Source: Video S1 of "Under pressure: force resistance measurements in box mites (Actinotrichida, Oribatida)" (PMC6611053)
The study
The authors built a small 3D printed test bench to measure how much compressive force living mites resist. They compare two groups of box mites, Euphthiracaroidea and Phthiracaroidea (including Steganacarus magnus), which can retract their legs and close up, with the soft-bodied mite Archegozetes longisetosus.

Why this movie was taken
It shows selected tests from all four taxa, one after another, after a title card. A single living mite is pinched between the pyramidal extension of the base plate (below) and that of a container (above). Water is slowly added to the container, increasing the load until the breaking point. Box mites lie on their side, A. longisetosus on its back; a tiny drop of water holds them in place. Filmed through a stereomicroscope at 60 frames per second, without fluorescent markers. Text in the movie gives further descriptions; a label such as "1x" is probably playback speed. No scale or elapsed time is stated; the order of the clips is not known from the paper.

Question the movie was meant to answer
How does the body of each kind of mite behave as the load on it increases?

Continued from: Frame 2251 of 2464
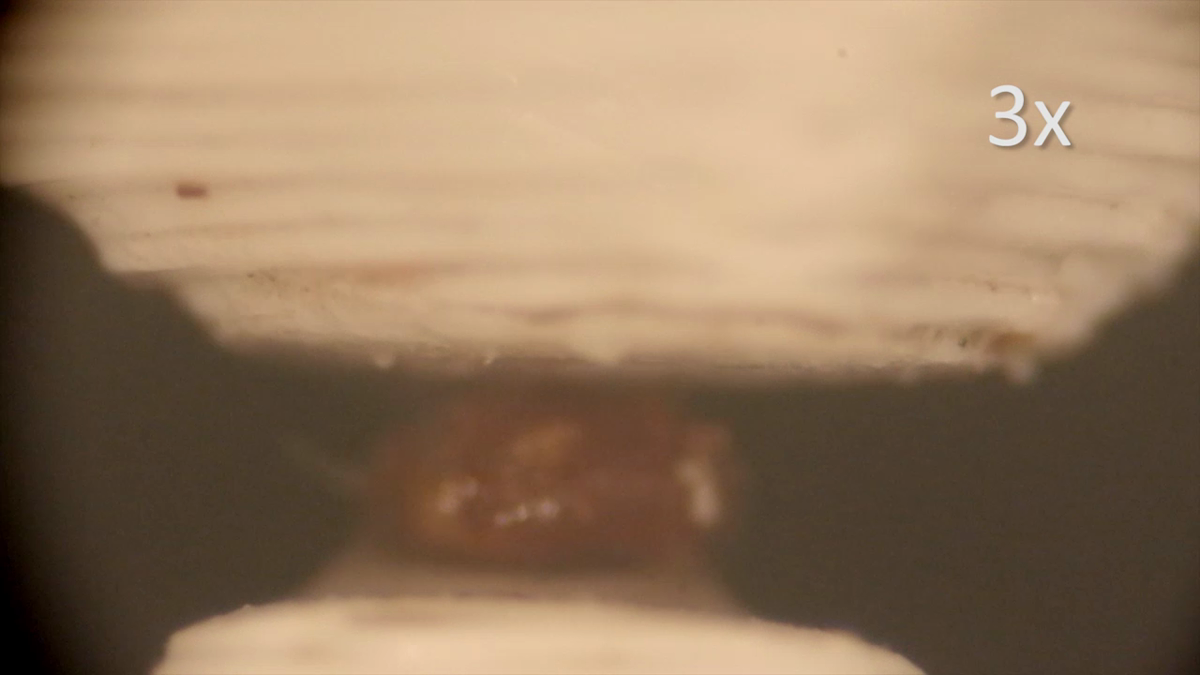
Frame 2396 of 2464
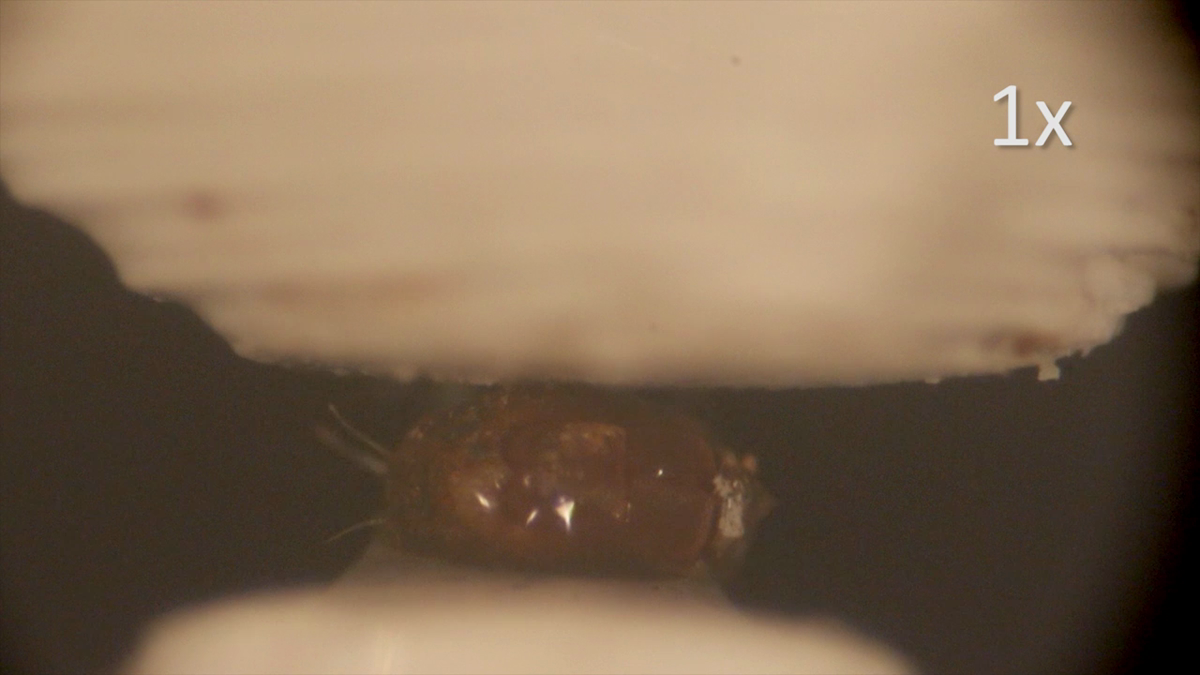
*Steganacarus magnus* still bears the load with its shell closed and without obvious yielding. Its length and rounded outline stay nearly constant, including through the 10x stretch, and the upper plate sinks by only about a twentieth of the body's height. Slight elastic flattening of the dome, or thinning of the water film, could each account for that. If water was being added throughout, the notogaster has taken a growing force as a stiff arch. No leg, gape, crack or leak appears, so rising haemolymph pressure has not forced ptychoidy open as it did in the second euphthiracaroid.

The sharper view shows several stiff hairs at the hind end, so the projection noted earlier was probably one of the notogaster's setae, not a fibre. They keep their spread, as expected where the hind wall is not buckling. A small new glint on the smooth ventral plates could mean a minute tilt under pressure, but a change in wetness or light would look the same. The brief blur before the end is not a collapse, since the body reappears unchanged.

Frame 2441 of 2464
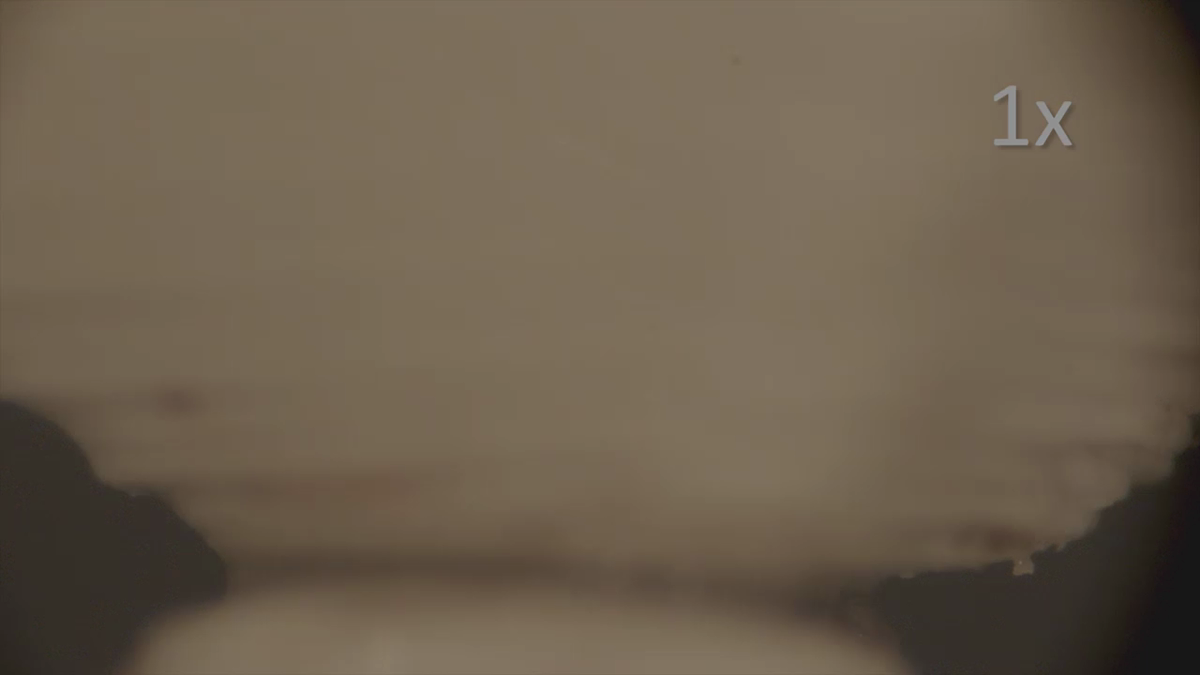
*Steganacarus magnus* fails as abruptly as the other box mites: its domed, closed shell is intact at the start, yet within 5 frames at the 1x label the plates have almost met, leaving only a thin dark seam. No marked flattening, lid opening or leg extrusion is seen beforehand, so brittle fracture or buckling of the probably mineral-stiffened notogaster is the likeliest cause. A stiff arch stores little visible strain, and once it cracks, the soft tissue and haemolymph cannot hold the load that has built up.

A little brownish material lies beyond the former front end, probably shell fragments or expelled contents, perhaps with the soil crust seen there earlier. Because no whole body appears outside the plates, crushing fits better than slipping out, though ejection out of view cannot be fully excluded. The first crack, and whether notogaster or lid joint gave way, stay unresolved.

The remains then stay still, without recoil; the final dimming is the movie fading out.

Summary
An oribatid mite is a fluid-filled body in a cuticle shell. Box mites add ptychoidy: muscles pull in the legs and shut the prodorsum against the notogaster. *Archegozetes* waved its exposed legs (frame 251), flattened at contact by roughly a quarter of its visible height (276), sank further while a leg still moved, then burst within 5 frames, with fluid escaping toward the front (by 406). The first euphthiracaroid stayed closed and nearly undeformed (546–736), then collapsed (by 866). The second had its legs forced out (by 1021) before its shell failed (by 1086). The small phthiracaroid (1236–1521) and large phthiracaroid (1616–1861) held their shape while shut, then broke suddenly. Another phthiracaroid was active with its legs out (1861–1996), completed closure under the plate and slipped out without visible breakage (1996–2116). *Steganacarus magnus* nearly kept its shape (2251–2396) and then collapsed (by 2441). All these collapses took at most 5 frames at the 1x label. The stiff domes probably spread load as arches until cracking or buckling, whereas *Archegozetes* probably relied on stretched cuticle and trapped fluid.

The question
The movie answers the question partly. How each body behaves is clear: *Archegozetes* flattens early, keeps yielding and then bursts (276–406), while the box mites lose only about a twentieth of their height or less before sudden failure (736–866, 1236–1521, 1616–1861, 2251–2441); the second euphthiracaroid sinks slightly more as its legs come out (1021). Closure and shell can fail separately, as that mite shows (1021–1086), and a closed phthiracaroid can escape by slipping (1996–2116). No legs were seen to be forced from the phthiracaroids under load, but one extrusion does not establish a difference between the groups. Force and scale are not shown, playback speed varies, and the clips are selected, so strength cannot be ranked. First cracks are hidden, so fracture, buckling and joint failure remain unseparated.

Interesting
1. The second euphthiracaroid's legs burst out within about 10 frames while its notogaster stayed domed, well after a pale patch had appeared at the lid's edge (866–1021). Squeezing the flanks may raise haemolymph pressure beyond what the closing muscles can hold, making closure a separate weak point. The extrusion is clear, the cause moderately likely. Test: record pressure and force while loading live, anaesthetised and freshly dead mites along different axes.

2. A phthiracaroid withdrew its last visible leg tips under the plate, then rolled and left the plates without visible breakage (1996–2116). Touch may trigger closure, and a smooth, rounded shell might also slip from a predator's jaws. The closure and escape are fairly certain, the trigger and defensive value speculative. Test: vary surface friction, wetness and load angle, compare live with dead mites, and film predator attacks.

3. *Archegozetes* expelled fluid mainly toward the front (276–406), and the second euphthiracaroid's fluid also lay beyond its opened front end (1086). The leg bases or front–hind junction may be the weakest seal once exposed, and in *Archegozetes* the fluid may carry oil-gland repellents. The direction is clear, the site and contents uncertain. Test: film from several angles, scan bodies by micro-CT just before and after rupture, and analyse the fluid by gas chromatography–mass spectrometry.

